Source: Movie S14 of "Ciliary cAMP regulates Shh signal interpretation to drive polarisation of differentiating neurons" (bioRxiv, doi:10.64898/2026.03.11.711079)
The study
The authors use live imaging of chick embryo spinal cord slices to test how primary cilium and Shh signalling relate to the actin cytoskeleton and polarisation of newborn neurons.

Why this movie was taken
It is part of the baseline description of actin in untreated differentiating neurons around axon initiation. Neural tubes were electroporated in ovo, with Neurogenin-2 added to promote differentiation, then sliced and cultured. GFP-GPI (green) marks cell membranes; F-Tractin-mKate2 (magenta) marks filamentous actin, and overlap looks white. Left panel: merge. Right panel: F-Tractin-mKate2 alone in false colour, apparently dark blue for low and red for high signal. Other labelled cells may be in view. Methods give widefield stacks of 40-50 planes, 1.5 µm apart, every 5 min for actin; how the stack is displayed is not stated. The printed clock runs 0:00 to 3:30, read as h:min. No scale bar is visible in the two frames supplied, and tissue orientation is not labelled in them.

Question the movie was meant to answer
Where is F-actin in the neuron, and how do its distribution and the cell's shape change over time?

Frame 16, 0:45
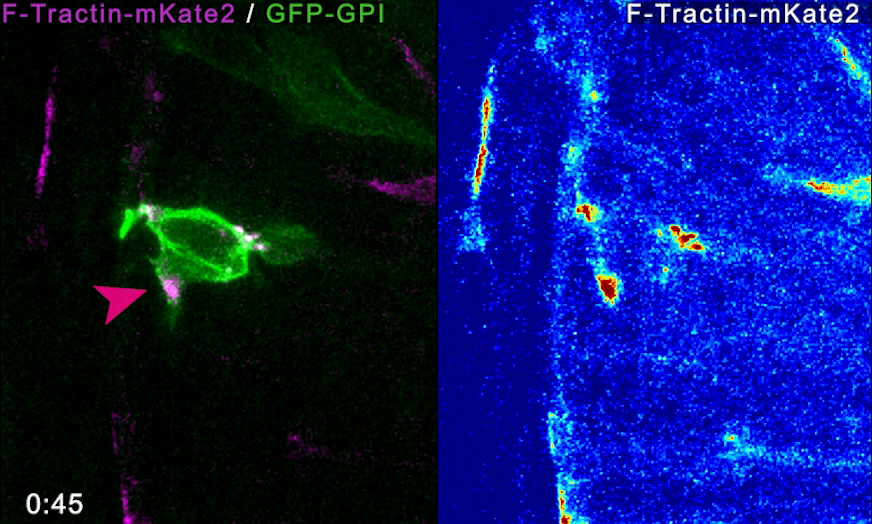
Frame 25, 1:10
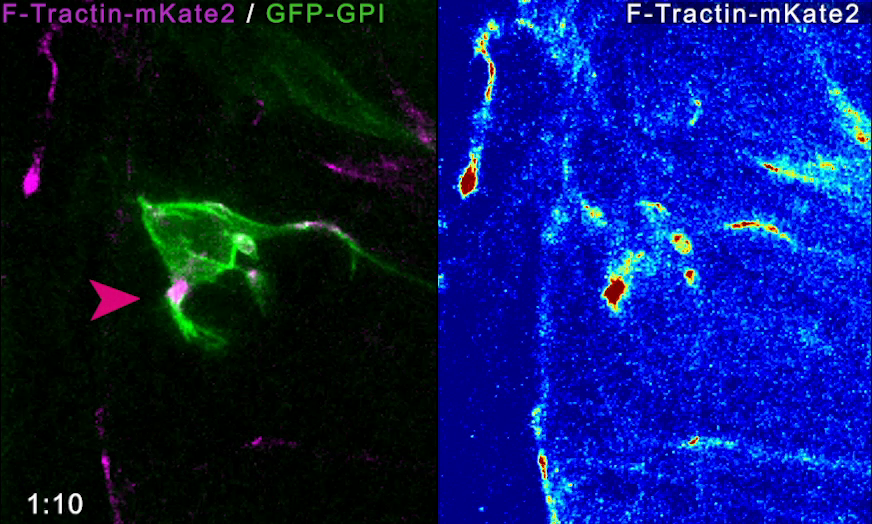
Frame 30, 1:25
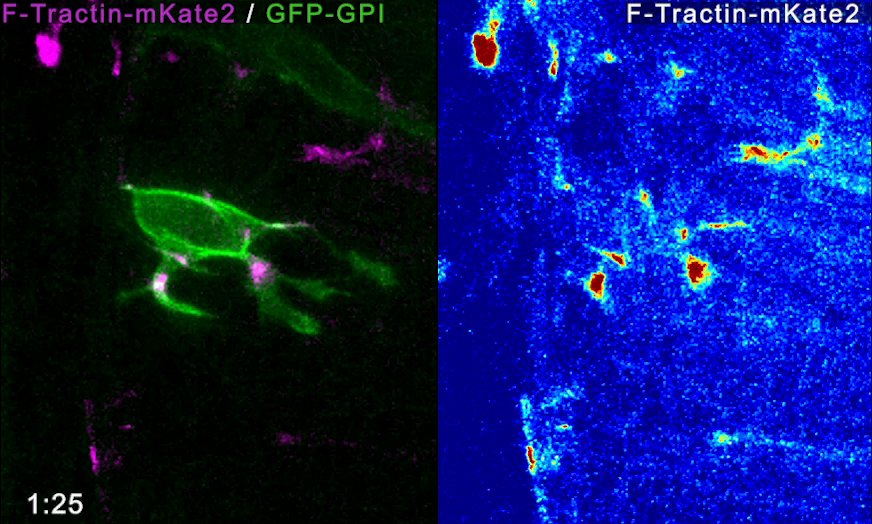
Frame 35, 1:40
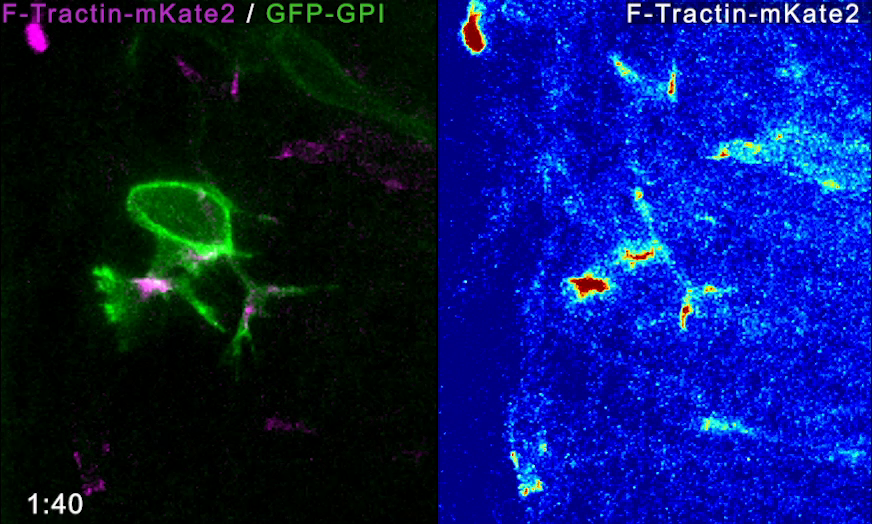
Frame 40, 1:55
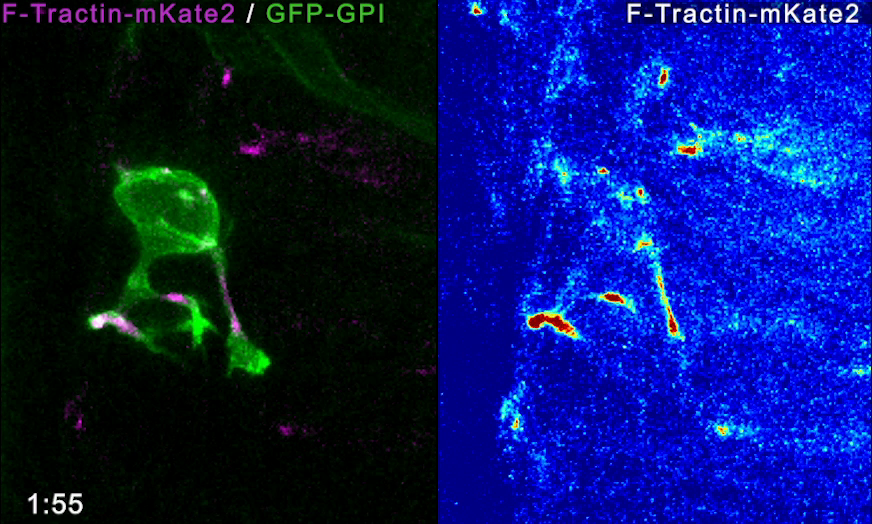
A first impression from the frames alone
The actin-marked site beneath the soma survives near-complete loss of its focus and later carries the last dominant arm. Seen: F-actin arrives at the site by 0:40-0:45, nearly disappears by 1:00, rebuilds at almost the same place by 1:05 and is large by 1:10. It then divides among branches from 1:20. The outgrowth there is never wholly lost; it becomes the stalk, and its foot produces the arm along the probable basal edge from 2:45. Inference: a memory other than the filaments themselves, such as adhesion, microtubules, a membrane domain or the centrosome, may hold the site and call actin back. This would place early site selection about two hours before one arm dominates. Axon identity is not confirmed, and other foci produced processes that failed.

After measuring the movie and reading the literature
Future axon stalk thins, then refills with actin
In one newborn chick spinal neuron, the small protrusion that becomes the base of the main arm shrinks and loses most of its actin for about 15 minutes, then refills, but some actin and membrane remain throughout and nearby spots refill just as often, so the movie does not show a memory of the exact site.

What cannot be tested comes first: this movie has no adhesion, microtubule or centrosome marker and no 3D stack, so the proposed cause, a memory held outside the actin filaments, is untested. What can be tested went mostly against it. Everything here is one dip in one cell.

A newborn spinal neuron must choose one place from which to send an axon. Several actin-rich spots come and go around this cell. The first reader saw the spot beneath the cell body almost vanish and return to the same place.

The dip is real. Actin in the small process beneath the soma falls from 120k at 0:45 to 34-38k at 0:50-1:00 and reaches 173k by 1:10, while whole-cell actin does not fall. The process stays attached in projection, becomes the stalk, and its foot carries the last arm.

The site is never empty. Residual actin stays far above matched background, and much of the loss is thinning of the process itself. Relative to membrane, actin falls only from 0.86 to about 0.5, though that part, at 0:55, is a genuine loss. This is what partial retraction and re-extension would look like.

Does return mark the winner? Lost foci elsewhere on the cell returned in 22 of 60 detections. Beneath the soma they returned in 23 of 31, so the winning side does refill more, which counts against my reading. Detections overlap, so these are descriptions, not statistics. The sharper question is whether actin returns to the spot or only to the side. Random dim points on the same side refilled as often as the lost spots did before 1:30 (0.78 against 5 of 7), and for the dip itself the chance values were 0.77 and 1.0. Later, 18 of 24 against 0.57 leaves room for a modest local effect. The movie supports a favoured side, not a remembered spot.

The paper uses this same cell. Fig 4A and S4A show it at 0:00, 0:35, 0:45, 1:10 and 2:10, concluding that one baso-ventral accumulation matures into the axon, in 22 of 25 cells. The dip falls between printed panels and is not described in the text read. The nearest paper, PMC9638849, shows baso-ventral actin before axon formation and a laminin cue in zebrafish. Of four other movies, one can test the dip and does not show it; Fig 5B from that cell does not either.

My reading is ordinary actin turnover in a surviving protrusion on a favoured side. Basal contact as the source of that favour is inference.

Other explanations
1. A site memory independent of filaments (adhesion, microtubules, membrane domain, centrosome): about 10%. For: return within about 1-3 µm; sector bias 23/31 against 22/60. Against: filaments and protrusion never vanish, and precision is not above the local null. In zebrafish the centrosome is away from the axon site at initiation and nascent axons can form without detectable microtubules (PMC9638849). A memory of the whole side, rather than the spot, is not excluded.
2. The process tilted or left the displayed depth at 0:50-1:00, so part of the dip is optical: about 12%. For: its GFP falls to a third at 0:50. Against: whole-cell signals stay steady; the actin/GFP ratio falls later. Not testable without the stack.
3. Unrelated foci passing by chance, with no site identity: about 8%. For: the local null; actin in the 80-160 sector was 7-10k at 0:25-0:30, with 36k at 0:20. Against: the process is continuous from 0:45.

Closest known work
PMC9638849 (opened), nearest: zebrafish spinal neurons in vivo. Same: F-actin marks the baso-ventral axon site before protrusion (14/15 cells; over 30 min ahead in 10/15), after transient protrusions that narrow to that side; laminin gives a basal cue. Differs: actin is 'persistently enriched'; no loss and return in the passages read. What is left as new is one dip of about 15 min in one cell.
PMC3121664 (opened): Rohon-Beard neurons; F-actin accumulation and protrusive activity precede axon initiation. No dip in the passages read.
PMC3087191 (opened): retinal ganglion cells; Kif5c signal oscillates between neurites before commitment, and laminin contact fixes the site. Differs: a microtubule motor marker, not F-actin.
PMC7252506 (search abstract only): cilium remodelling in differentiating chick neurons.

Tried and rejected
Missing frames: rejected, all 43 time points are present, including 0:55, which the sheet omitted. Bleaching or general defocus: rejected. Drift as cause: too small to 1:00. Total filament loss: rejected. My own angular-sector event count was weak: detections overlapped, the sub-somal sector had the most (9 of 23 overlapping; 6 of 17 distinct), and the soma centre jumped over 20 px at 1:00, 1:55, 2:00, 2:05 and 3:30, so I replaced it with fixed-site foci and a random-point null. Fixed 18 px sites can catch a neighbouring focus. Repeat in S24: not found.

